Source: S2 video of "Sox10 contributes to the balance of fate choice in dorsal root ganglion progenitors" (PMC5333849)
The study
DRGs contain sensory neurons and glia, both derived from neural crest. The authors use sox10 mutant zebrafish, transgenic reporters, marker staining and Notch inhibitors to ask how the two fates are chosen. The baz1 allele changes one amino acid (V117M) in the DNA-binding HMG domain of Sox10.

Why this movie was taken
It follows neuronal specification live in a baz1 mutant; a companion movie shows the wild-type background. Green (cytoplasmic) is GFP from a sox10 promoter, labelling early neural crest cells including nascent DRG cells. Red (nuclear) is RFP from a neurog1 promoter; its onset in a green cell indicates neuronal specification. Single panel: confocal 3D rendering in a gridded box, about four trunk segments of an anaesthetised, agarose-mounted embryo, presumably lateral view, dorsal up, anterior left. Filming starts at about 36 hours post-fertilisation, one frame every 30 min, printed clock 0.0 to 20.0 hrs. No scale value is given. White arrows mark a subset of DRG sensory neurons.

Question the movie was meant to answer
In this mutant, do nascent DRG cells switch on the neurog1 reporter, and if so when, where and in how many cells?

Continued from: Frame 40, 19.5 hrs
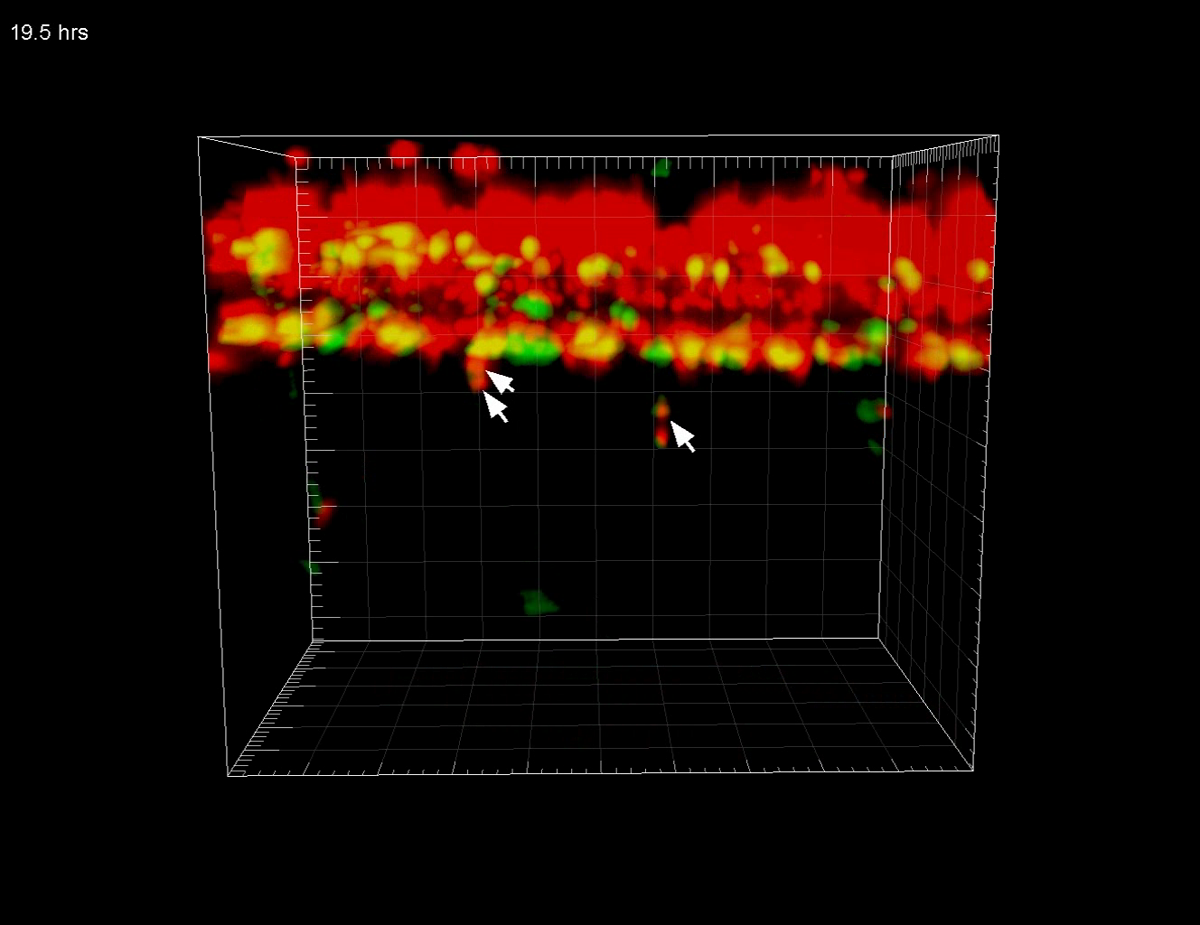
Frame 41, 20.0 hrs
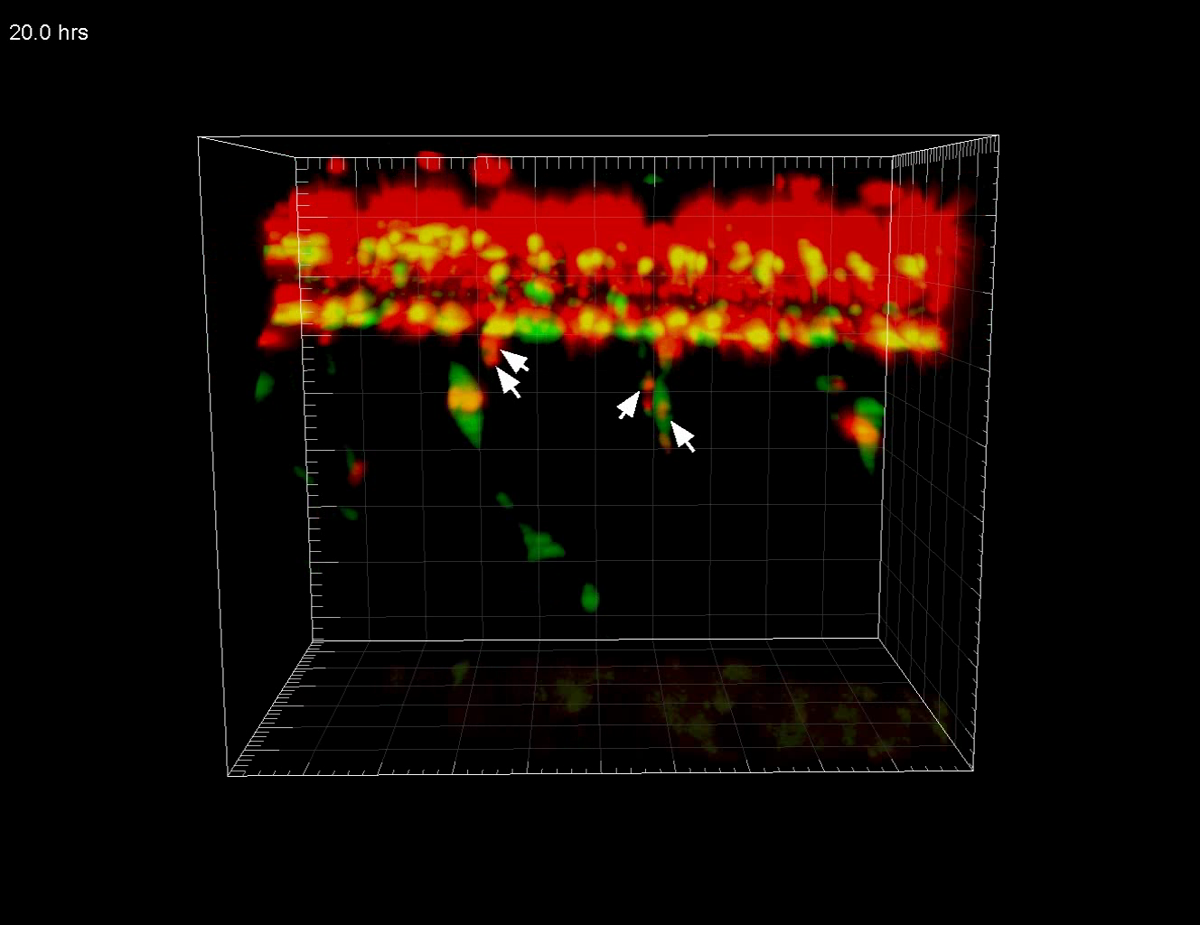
By about 56 hpf, V117M progenitors have kept their sensory commitment: the near-side ganglia return with their neurog1:RFP cells as the cord cells draw back together, so the loss at 19.5 hrs was displacement. The second mass holds two touching bright lobes, probably two nuclei, in a sox10:GFP spindle, and the fourth holds a nucleus plus its rostral lobe, a likely second neuron. In the third, the stacked rostral pair and the strand's RFP now appear together under separate arrows, supporting their assignment to opposite-side DRGs; the strand also keeps a spot near its ventral tip. The second deeper pair remains nearly GFP-free.

The first near-side mass is a small GFP remnant still parted from the RFP at the cord's edge, with clipping still possible. Its deeper partner keeps a compact RFP spot above a thin GFP remnant, a probable neuron despite the nearby cord. The possible misplaced neuron shifts back with its ventral neighbours.

Overall, neurog1 came on in probably all eight ganglia in view, asynchronously and in about one or two detectable cells each. V117M therefore permits specification; whether timing or number is abnormal cannot be judged from this embryo alone.

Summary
In this V117M mutant, trunk neural crest forms segmental DRG groups, from which some progenitors enter the sensory neuron programme. At 0 hrs (about 36 hpf), sox10:GFP streams already occupy four segments, with no clear neurog1:RFP nucleus in any DRG mass. The chains separate by about 2–3.5 hrs into dorsal groups and ventral cells, some of which keep extending and withdrawing processes.

Faint RFP arises in the first near-side mass at 3.0 hrs, where the labelled cell shifts to the dorsal edge by 6 hrs, then in the second at about 4 hrs and the fourth at about 5 hrs. These become compact, nucleus-like spots by 10 hrs and strengthen to 14 hrs, as expected for gradual reporter accumulation. Further RFP-positive cells appear from about 11.5 to 16 hrs and brighten to 20 hrs. GFP fades in the second segment's deeper pair, whereas the second near-side neurons still lie in a GFP-positive spindle. Sudden losses at 0.5, 7.0, 10.5 and 19.5 hrs were reversible displacements. Notch restraint could explain the few neurons per group, but was not tested here.

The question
Largely answered. V117M progenitors do switch on neurog1:RFP, detectably from 3.0 hrs (about 39 hpf); the first arrow, at 7.5 hrs, marks a cell already visible earlier, and commitment itself must precede both. Recruitment is staggered: a second cell in the second deeper ganglion at about 12–13 hrs, a second lobe in the second near-side mass from 11.5 hrs, rostral cells in the third from 12.0 and 15.5 hrs, strand cells there at 15.5–16 hrs, the first deeper ganglion at about 14 hrs and the fourth deeper at 15.5–16 hrs. By 20.0 hrs all eight ganglia have at least one probable positive cell, usually one or two. Wild-type zebrafish DRGs begin with two to five neurons (PMC3438120).

In the wild-type companion, the arrowed DRG cell's RFP becomes separable from the cord at about 15 hrs and is marked from 16.0 hrs; another group overlaps the cord row earlier. The two movies therefore give no sign that specification is delayed or scarcer in the mutant. One embryo each, with different reporter brightness and orientation, cannot establish that it is earlier or excessive. Exact counts stay uncertain because ganglia overlap in depth, some lie against the cord and touching lobes may be one nucleus.

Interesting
First, an RFP-positive cell appears beside the first segment's deeper ventral crest at 16.0 hrs and brightens to 20 hrs. It could be a misplaced sensory neuron or another neurog1-expressing cell; little GFP overlaps it. The signal is real with high confidence; its identity is not. Photoconversion with Elavl and Isl1 staining, compared with wild type, would test this.

Second, the lower spinal cord row is almost RFP-only at 6 hrs (about 2% of its RFP area also shows GFP) but about half double-positive by 14 hrs. In the wild-type movie this overlap stays near 15%. Cord neurons may activate the sox10 transgene, or GFP-positive glial precursors may overlap them in depth; the wild-type GFP is dimmer, so a true mutant difference is unproven. The change is clear; coexpression is moderately likely. Single optical sections, sox10 in situ and Olig2 staining would separate these.

Third, the second to fourth segments' GFP-positive DRG areas shrink by roughly 30–50% while neurons accumulate. Progenitors or glia may be dying, dispersing or silencing sox10. The near-total loss of the first near-side mass is weaker evidence, because it drifted to the rostral edge of the volume. My confidence in a biological cause is low. Lineage tracing, a death reporter and glial markers in a deeper volume would help.

